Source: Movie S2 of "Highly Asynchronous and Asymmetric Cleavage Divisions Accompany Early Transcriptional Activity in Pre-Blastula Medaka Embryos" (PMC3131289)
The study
The authors examine cell division timing, cell shape and volume, and the start of transcription in medaka (Oryzias latipes) embryos before the midblastula transition.

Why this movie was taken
To follow nuclei live through cleavage in an embryo described as having divided symmetrically from 2 to 4 cells. The egg was injected with H2B-eGFP mRNA at late stage 0; the fluorescent histone labels chromatin (grey). The embryo was mounted in low-melting agarose, animal pole down, and scanned by confocal microscopy. Frames are probably maximum projections of stacks. Single panel, 119 frames, one per 4.107 min, from about 4 cells to 1000–2000 cells. The clock runs from 00:00:00 to 00:08:04, which fits days:hours:minutes (about 8 h). No scale bar.

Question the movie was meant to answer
How is the timing of nuclear division related between cells of the embryo, in each cycle and across positions?

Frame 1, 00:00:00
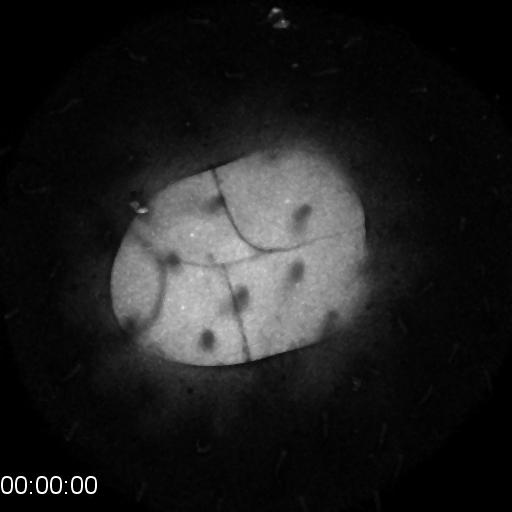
The system is a medaka embryo in early cleavage, with a cap of cytoplasm dividing on top of a large yolk that stays uncleaved. In fish embryos generally, these first cycles run on maternal mRNA and protein, alternate rapidly between DNA replication and mitosis with little gap phase, and partition the cytoplasm into ever smaller cells without growth. Near-synchronous mitoses can come from similar cell-cycle clocks started together, perhaps coordinated by shared cytoplasm or signals. Later cycles usually lengthen and desynchronise around the midblastula transition. Following H2B-eGFP chromatin will test how closely the nuclei keep time, and whether position matters.

Here the blastodisc has four blastomeres. The two second-cleavage furrows meet the long first furrow at offset points, so the cells are not a perfectly regular square. The cytoplasm is diffusely fluorescent, probably from newly translated H2B-eGFP not yet bound to DNA plus some autofluorescence, so chromatin shows only as faint single specks in some of the cells, too small and dim to assign a mitotic phase. A blurred curved band and several dark ovals, broader and softer than the furrows, are probably shadows of material in front of the embryo rather than cell boundaries or nuclei.

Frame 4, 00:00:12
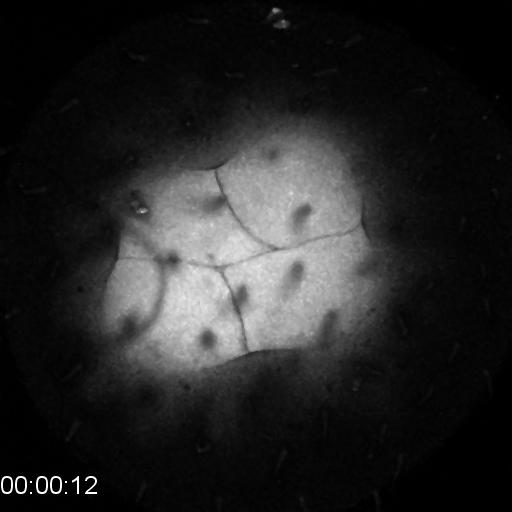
The four blastomeres are finishing separation and taking on their own shapes. The outer ends of the furrows sink into notches, while the free margins between them bulge outward and blur as they curve out of focus. The curved contact bordering one cell straightens and meets the long furrow at a sharper angle. Probably cortical actomyosin is rounding each cell, and tension is rebalancing across contacts. The offset between the two second-cleavage furrows persists, so it need not mean unequal division.

The long furrow can now be followed to the margin, straight across the blurred arc. The arc and dark ovals stay put while contacts move, and some straddle two cells, which confirms that they are shadows and that there are four cells.

The nuclear cycle has not yet visibly moved on: the faint chromatin specks remain single, one per cell where they can be followed, and no new furrow starts, so the mitotic phase is still unreadable. The cytoplasm looks brighter only in the last frame, a single step that static material outside the embryo partly shares, so display scaling explains at least part of it and steady H2B-eGFP translation cannot be read from it.

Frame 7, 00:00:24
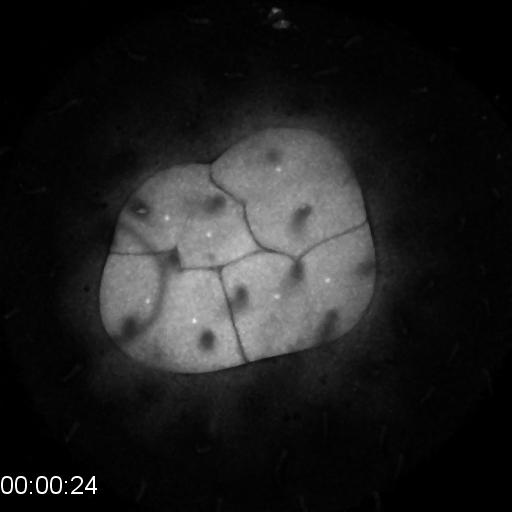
All four blastomeres go through anaphase almost together and begin the third cleavage. H2B-eGFP chromatin, until clock 00:00:16 single faint specks, resolves into compact paired masses. Pairs are already visible in three cells at 00:00:20, and in the two cells where both sisters can be followed their spacing grows about 1.7- and 2.1-fold by 00:00:24. In the third, one sister is then lost, probably behind a stationary shadow. The fourth shows only one sister at 00:00:20, the other probably hidden by the arc-shaped shadow, but a clear pair by 00:00:24. Any timing differences are therefore no larger than about one 4-minute interval, consistent with four cell-cycle clocks still running in step.

Before this, the outer notches smooth out and the margins sharpen, probably as the blastomeres relax and flatten. Old contacts then kink where the planes midway between the sister masses would meet them. These kinks probably mark new furrows, where spindle midzone and aster signals activate RhoA and actomyosin; no furrow has yet crossed a cell. Three chromatin pairs separate roughly along the long furrow, while the fourth separates across it, so a regular two-by-four array looks unlikely.

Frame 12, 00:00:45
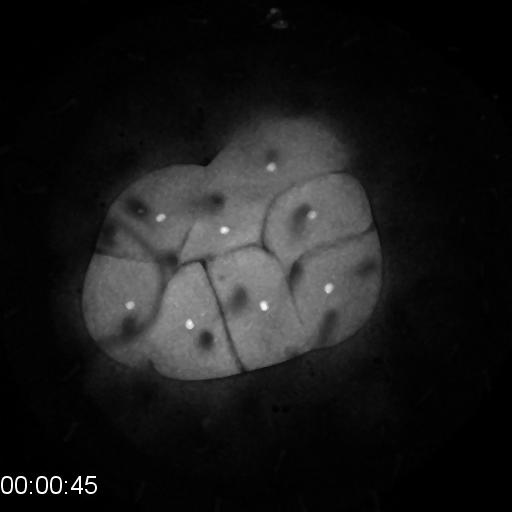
The embryo completes its third cleavage, going from four to eight cells, and its nuclei then enter the next interphase together. Most of the remaining sister separation happens by clock 00:00:32, as expected from late anaphase and aster-driven spacing. The kinks do become furrows, which cross between sister chromatin masses and reach the outer margin last, where notches appear near 00:00:41–45. The sister lost earlier re-emerges beside its shadow, completing four pairs.

All eight chromatin masses enlarge and brighten at similar rates, and none divides again. They are probably nuclei re-forming and importing H2B-eGFP while replicating DNA, though resolution is too low to exclude early recondensation. The cytoplasm dims late, but nuclear uptake alone may not explain it, since the outermost cell and its contacts also blur, probably as cells round or tilt out of focus.

The predicted irregular layout is confirmed: one side forms a row of four, while the crosswise division on the other leaves one daughter protruding outward. This orientation difference has not disturbed synchrony at 4-minute resolution.

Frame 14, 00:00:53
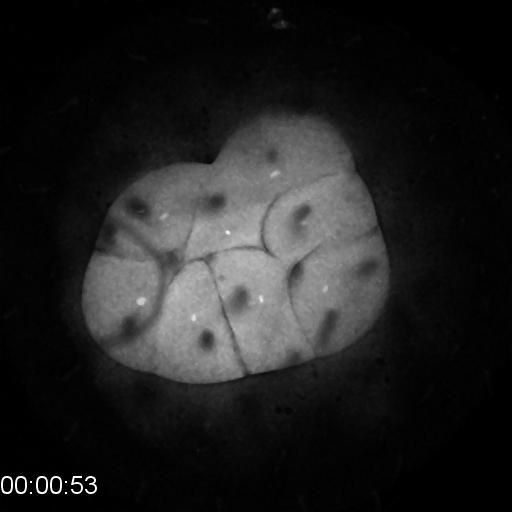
Seven of the eight blastomeres enter the fourth mitosis within one roughly 4-minute interval. Their large, round H2B-eGFP masses persist to clock 00:00:49, then shrink by 00:00:53 to small spots or short bars. The bars are probably metaphase plates seen edge-on, after chromosome condensation and nuclear envelope breakdown. This supports the earlier reading of interphase nuclei.

The eighth nucleus, at one end of the row of four, remains large and round, giving the first visible lag. Because one frame separates the states, the true delay could be seconds or several minutes. One cell cannot establish a positional pattern.

Cytoplasmic fluorescence rises across the embryo. Nuclear release of soluble H2B-eGFP may contribute, but the lagging cell brightens too, so geometry or display scaling probably matters.

The outer notches smooth and the protruding cell's margin sharpens, repeating the pre-cleavage change and suggesting cycle-linked cortical relaxation. No new furrow has appeared.

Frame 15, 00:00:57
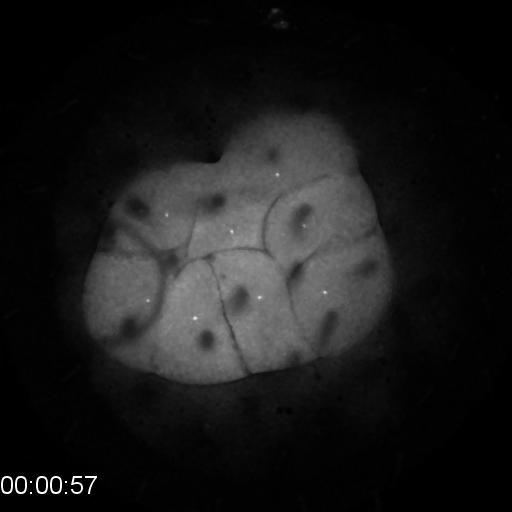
All eight blastomeres are now in the fourth mitosis: the lagging cell has condensed its chromatin too, its large H2B-eGFP mass shrinking within one interval to a point like those of the other seven. Its entry therefore trailed theirs by less than about 8 minutes, and whether it also enters anaphase late remains open. No mass has split, so no sister separation is visible.

The other seven masses have also compacted further, with bars becoming small dots. Edge-on plates would have to rotate together to do this, so the bars I called metaphase plates were more probably nuclei or chromosome clusters still condensing. The dots could be prometaphase or metaphase; resolution cannot decide.

The cytoplasm dims across all cells, although nuclei have just broken down or stayed condensed. This weakens nuclear H2B-eGFP release as the cause of the earlier rise and favours changes in focus or display scaling. No furrow has started, consistent with chromosomes not yet having separated.

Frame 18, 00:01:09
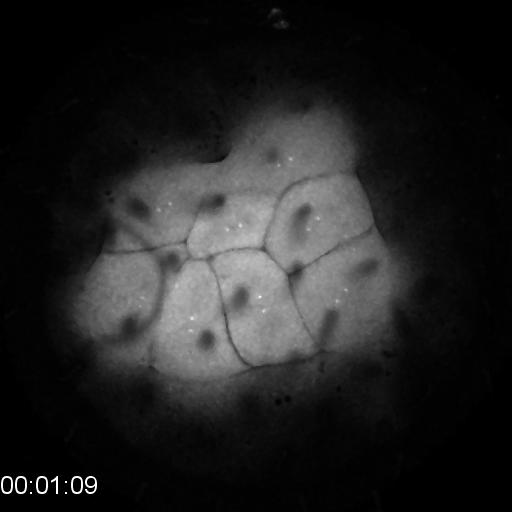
All eight blastomeres pass from metaphase to anaphase of the fourth mitosis almost together. Each H2B-eGFP mass stays single and compact through about clock 00:01:01, and by 00:01:09 all eight have become close pairs, faintest in the cell at the end of the row beside the curved shadow. An inner cell of the second row may split slightly ahead, already looking double at 00:01:05, so the last-condensing cell's lag has shrunk below resolution. A shared anaphase clock (APC/C activation) is probable. Paired masses first appeared at 00:00:20 last cycle, giving about 49 minutes per cycle.

In the row's two inner cells the sisters part along the cells' long axes, roughly perpendicular to the row; one was a bar lying across that axis at 00:01:05, as expected of a metaphase plate. Shape probably guides spindle orientation.

Outer margins blur before anaphase while inner contacts sharpen, so the earlier flatten-before-cleavage pattern is not repeated simply; rounding or tilt could explain it. No furrow is visible yet.

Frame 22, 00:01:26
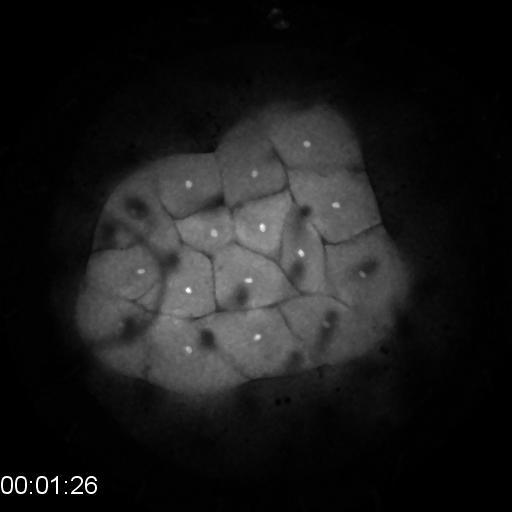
The embryo carries out its fourth cleavage, from eight toward sixteen cells, and its nuclei re-form. Sister chromatin masses part fastest between about clock 00:01:13 and 00:01:18 and then slow, as expected when aster-driven anaphase separation ends. The H2B-eGFP masses then grow and brighten together, probably through decondensation and import. Cytoplasm dims meanwhile, consistent with uptake, though display scaling may contribute. Fourteen nuclei are visible; the missing two, each a sister of a visible nucleus, are probably behind shadows.

Cytokinesis looks less uniform. Contacts kink by 00:01:18 around one inner cell of the row, while its neighbour away from the protruding cell furrows clearly only by 00:01:22–26, though both sister pairs separate similarly. Local furrow timing can therefore spread by about one frame without nuclei falling out of step. The furrow in the row's end cell beneath the protruding side still ends inside the cell.

The row's inner cells split into inner and outer daughters across their long axes, supporting shape-guided division. Margins sharpen during cytokinesis, after anaphase this time.

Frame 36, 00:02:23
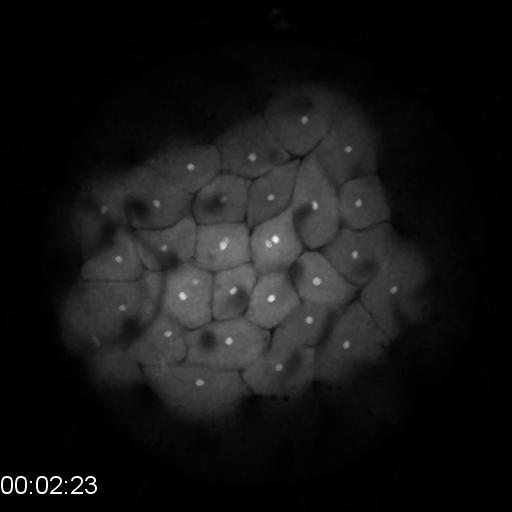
The embryo completes its fifth mitosis, from 16 to about 32 cells, and begins adding depth. Three of the four innermost cells now each show two H2B-eGFP masses inside one outline, overlapping, touching or one much fainter, with no furrow between them. Their spindles probably tilted along the depth axis, stacking the daughters; undivided binucleate cells are less likely but cannot be excluded without side views. The fourth, widest inner cell splits in the plane, as shape-guided orientation predicts.

Mitotic entry spreads slightly. By clock 00:01:46 the innermost nuclei have shrunk or faded, one of them less than the rest, while many outer nuclei remain large; by 00:01:50 nearly all have condensed. Any centre-first order is therefore weak and about one frame long. Sister separation is tighter: the resolved masses are still single at 00:01:59, and most cells, inner and outer, show pairs at 00:02:03, about 53 minutes after the previous anaphase. Cells thus reach anaphase together even after entering mitosis slightly apart.

Around thirty nuclei then enlarge and brighten together, again consistent with re-formation and histone import, and new contacts separate the in-plane daughters by 00:02:15.

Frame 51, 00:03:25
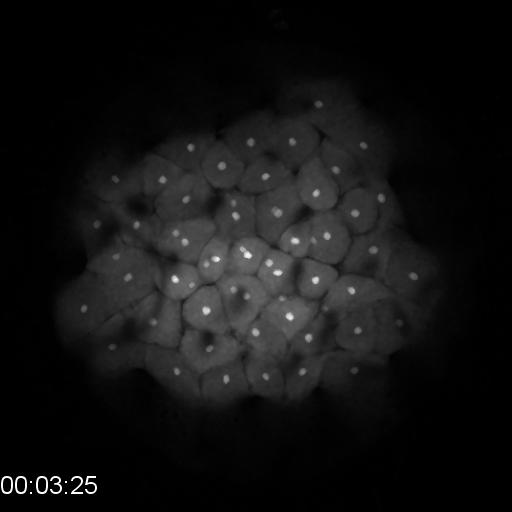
The embryo goes through its sixth mitosis, from about 32 toward 64 cells, and a centre-to-margin delay becomes clearer. Most inner nuclei have condensed by clock 00:02:44, while a group of four or five marginal nuclei, all along one side, are still large. By 00:02:52 several inner cells show paired sisters, but these late cells have only single compact masses. At 00:03:04 one of them has a small pair with no evident furrow, while many inner cells have divided and are re-forming nuclei. The typical centre-to-margin delay in condensation is about 6 minutes, and the late side of the margin trails the opposite side by about 4 more. It is not strictly positional, since one inner nucleus also lags. This strengthens the centre-first order I called weak and adds a one-sided tilt. Small differences in clock speed could accumulate, or a graded cytoplasmic factor could act.

Condensation recurs about 51–54 minutes after the last round, so the cycle has not visibly lengthened.

More than fifty nuclei then enlarge. The inner cells round up as they cleave, and several new outlines contain two nuclei, consistent with continued layering, though binucleate cells remain possible.

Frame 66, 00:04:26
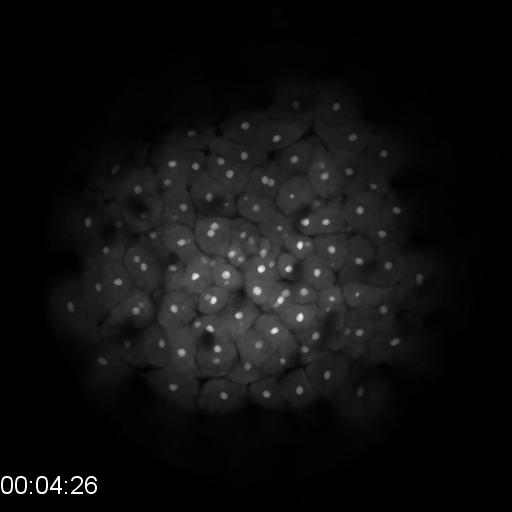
The embryo goes through its seventh mitosis, from about 64 toward 128 cells, with the nuclei loosely in step but no longer in phase. By clock 00:03:33 several inner nuclei have condensed to small H2B-eGFP spots, while most marginal nuclei stay large. At 00:03:37 the largest nuclei lie mainly along the same side of the margin that was late last time. By 00:03:45 nearly all have condensed, and some inner ones have split. The leaders sit to one side of the centre, and one of the most central nuclei is still large at 00:03:33, so position biases timing without fixing it. The centre-to-margin lag is about 7 minutes, and local condensation times across the disc spread over about 11 minutes, against about 9 last cycle. The cycle still takes about 53–55 minutes.

One early inner outline, which held two overlapping nuclei, shows at least four spots at 00:03:45. Stacked cells dividing nearly together would explain this, as would nuclei sharing cytoplasm.

The visible nuclei nearly double and enlarge by 00:04:26, inside smaller cells. Cytoplasm dims as they grow, again suggesting histone import, although display scaling could contribute.

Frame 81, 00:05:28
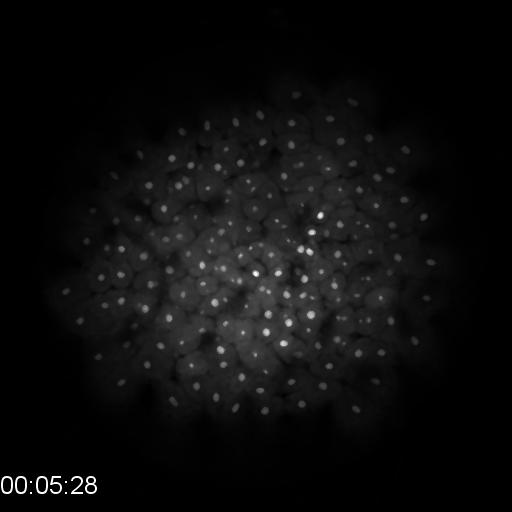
The embryo completes its eighth mitosis, from about 128 toward 256 cells, and its inner cells are already entering the ninth. By clock 00:04:39 most inner nuclei have condensed to small H2B-eGFP spots, while nuclei along one side and the adjoining margin, the same side as before, are among the last still large. By 00:04:47 many inner cells hold sister pairs, and nuclei then grow until 00:05:20, with those on the late side still small at 00:05:08.

By 00:05:28 many inner nuclei have shrunk and dimmed again, while nearly all marginal ones remain large. Mitosis therefore still runs centre first, with a margin lag of about 9 minutes. The cycle has begun to lengthen slightly: inner condensation recurs after about 57 and then 59 minutes, against 51–53 before. Clusters of large nuclei persist inside the condensing region, so position alone does not set timing. Neighbours probably share a late clock through common ancestry, or lie in another layer.

Overall cytoplasmic brightness partly follows display scaling, but around 00:04:31–00:04:35 cytoplasm on the early side brightens by about 5% relative to the late side while its nuclei shrink. Such a local change supports H2B-eGFP release at mitosis.

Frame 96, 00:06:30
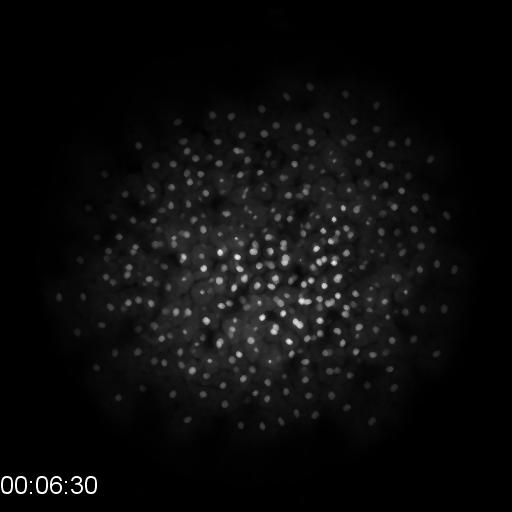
The embryo goes through its ninth mitosis, from about 256 toward 512 cells, and its cycle is lengthening further. By clock 00:05:36 most inner nuclei have condensed to small H2B-eGFP spots, some already paired, while many marginal nuclei stay large, mostly on the side that was late in earlier rounds. The margin has condensed by 00:05:49. Inner nuclei are re-forming by 00:06:01, when marginal ones are still small, so the centre-first lag persists, typically about 11 minutes and up to about 20 on the late side.

The late inner cluster at 00:05:28 condenses afterward, and several of its cells look round, with short bars or close pairs, at 00:05:49, probably mitotic rounding.

At 00:06:30 only scattered inner nuclei have shrunk again, whereas many had 62 minutes earlier, so this cycle exceeds about 62 minutes. In other medaka embryos cycles also lengthen gradually from the 64-cell stage, and extra Chk1 slows even early cleavages (PMC11315934); slower replication or Chk1 activity as nuclei outnumber maternal factors could act here. Large nuclei persist in much the same central region, consistent with inherited lag or layering.

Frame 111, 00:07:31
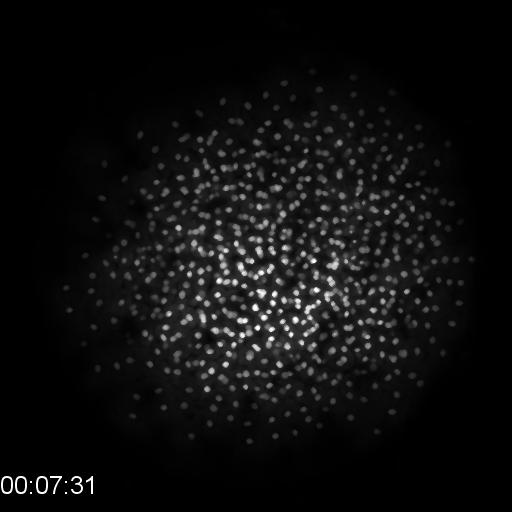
The embryo goes through its tenth mitosis, from about 512 toward 1,000 cells, and its centre-first order largely breaks down. By clock 00:06:42 most inner nuclei have condensed to small H2B-eGFP spots. The margin on the early side condenses with them, at about 00:06:37, while the margin on the habitually late side follows some 8 minutes later. The innermost zone as a whole no longer leads the ring around it, because a contiguous inner group keeps large, bright nuclei. About ten remain at 00:06:50 and five at 00:06:58, including a row of four, while many other cells already hold sister pairs. At 00:07:11 one is still large, and its neighbours have condensed.

These cells trail most of the disc by roughly 15–35 minutes and enter after the margin. Their region overlaps the late inner patch of the ninth round. Their grouping fits shared ancestry or a separate superficial layer; longer histone import could also brighten them.

Inner condensation recurs about 66–68 minutes after the last round, supporting cycle lengthening. At 00:07:31 re-formed nuclei are large almost everywhere, with no clear new wave. Whether zygotic transcription has begun cannot be read from chromatin alone.

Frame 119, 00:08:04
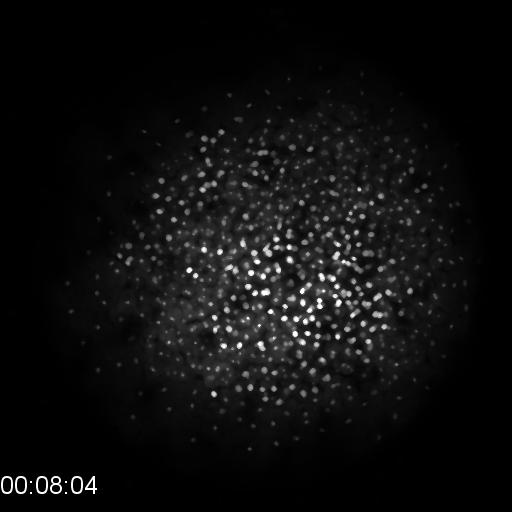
The embryo enters its eleventh mitosis, from about 1,000 toward 2,000 cells, as regional patches that the movie ends too early to see completed. By clock 00:07:44 small H2B-eGFP spots appear in an inner patch to one side of centre, and by 00:07:52 condensation is also spreading on the opposite side. Most marginal nuclei are small by 00:08:00–00:08:04, yet many inner nuclei are still large and bright: nuclear contrast has fallen by about a third at the margin but only about 15% in the centre. Mitosis is therefore no longer centre-first; it starts in an intermediate ring and much of the centre is last.

The large nuclei include the earlier late region, but are too numerous to descend only from its last few laggards. Inherited timing, layering or local differences in clock slowing could all contribute, and the lineages cannot be followed here.

Regions that do condense do so more than about 73 minutes after the previous round, supporting further lengthening. The first patch's cytoplasm brightens locally as its nuclei shrink, which display scaling alone cannot explain; this favours H2B-eGFP release at envelope breakdown. The spreading timing fits approach to the midblastula transition, but transcription remains unmeasured.

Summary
The blastodisc of this medaka embryo divides repeatedly on an uncleaved yolk, probably driven by maternal cell-cycle clocks. H2B-eGFP chromatin condenses, separates into sister masses and re-forms growing nuclei, while furrows cross between the sisters. Four blastomeres enter anaphase together (00:00:20–24) and become eight by 00:00:45. The eight begin condensing within two frames of each other (00:00:53–57), separate sisters together by 00:01:09, and form new contacts by 00:01:26. From the fifth mitosis (about 00:01:46–02:15), some daughters apparently stack in depth, so the disc probably starts to become layered.

Mitoses recur about every 49–55 minutes up to the seventh, then inner rounds follow after about 57, 59 and 68 minutes, and the last after more than 73. This gradual slowing matches that reported in medaka from the 64-cell stage (PMC11315934), although cycles there start near 30 minutes. From the sixth to the ninth mitosis inner cells lead the margin by about 6–11 minutes, and one side of the margin is late every time. In the tenth the centre no longer leads, some inner cells fall 15–35 minutes behind around 00:07:00, and the eleventh (00:07:44–08:04) spreads as patches with much of the centre last. This fits approach to the midblastula transition, but transcription was not measured.

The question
The movie answers this for broad timing. Anaphase is synchronous within about one 4-minute frame at 4 cells (00:00:20–24), at 8 cells (00:01:05–09) after a small lag in condensation (00:00:53), and in most of the 16 cells (00:01:59–02:03). After that, timing depends on position in two ways. First, the centre precedes the margin, weakly at 00:01:46, clearly at 00:02:44–03:04, and increasingly at 00:03:33–45, 00:04:35, 00:05:28 and 00:05:36–06:01. Second, the same side of the margin trails the opposite side by about 2–8 minutes in every round from the sixth; it is the side where the 8-cell laggard lay, though lineage was not traced. Local condensation times spread over about 9 minutes in the sixth round and 18 in the tenth. Late inner groups (00:06:50–07:11) and patches (00:07:44–08:04) then override centre-first order. The companion embryo is visibly elongated and irregular, and is described as dividing in waves from one pole to the other, so this is the embryo described as symmetric; here the one-sided delay is only a tilt on a mainly radial order. Shadows, projection, untracked lineages and one embryo per condition limit the answer, and mechanism remains unresolved.

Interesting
1. Local timing repeats from round to round: the same margin side is late from 00:02:44 onward, and an inner late patch seen at 00:05:28 overlaps the laggards at 00:06:50–06:58 and large nuclei at 00:08:04. Inherited clock timing, a lasting cytoplasmic difference or a distinct layer could explain it. I am confident of the repeat, but unsure that the patch is one lineage. Photoconverting one early blastomere's nuclei and tracking them in 3D would test this.

2. Several inner outlines contain two nuclei after the fifth mitosis (by 00:02:15). Spindles probably tilted in depth and stacked the daughters, with moderate confidence; binucleate cells remain possible. Membrane and tubulin markers in side view would decide, and gently changing cell shape would test what orients the spindles.

3. Cytoplasm brightens as nuclei condense. The early whole-embryo jumps (00:00:12, 00:00:53) are at least partly display scaling, because static material outside the embryo changes with them. Later, a region whose nuclei condense first brightens by a few percent relative to the rest (00:04:31–35, and locally at 00:07:44–07:52), so mitotic release of unbound H2B-eGFP is plausible, with moderate confidence. Unscaled 3D intensities, with an inert cytoplasmic dye and a nuclear-envelope marker, would test this.

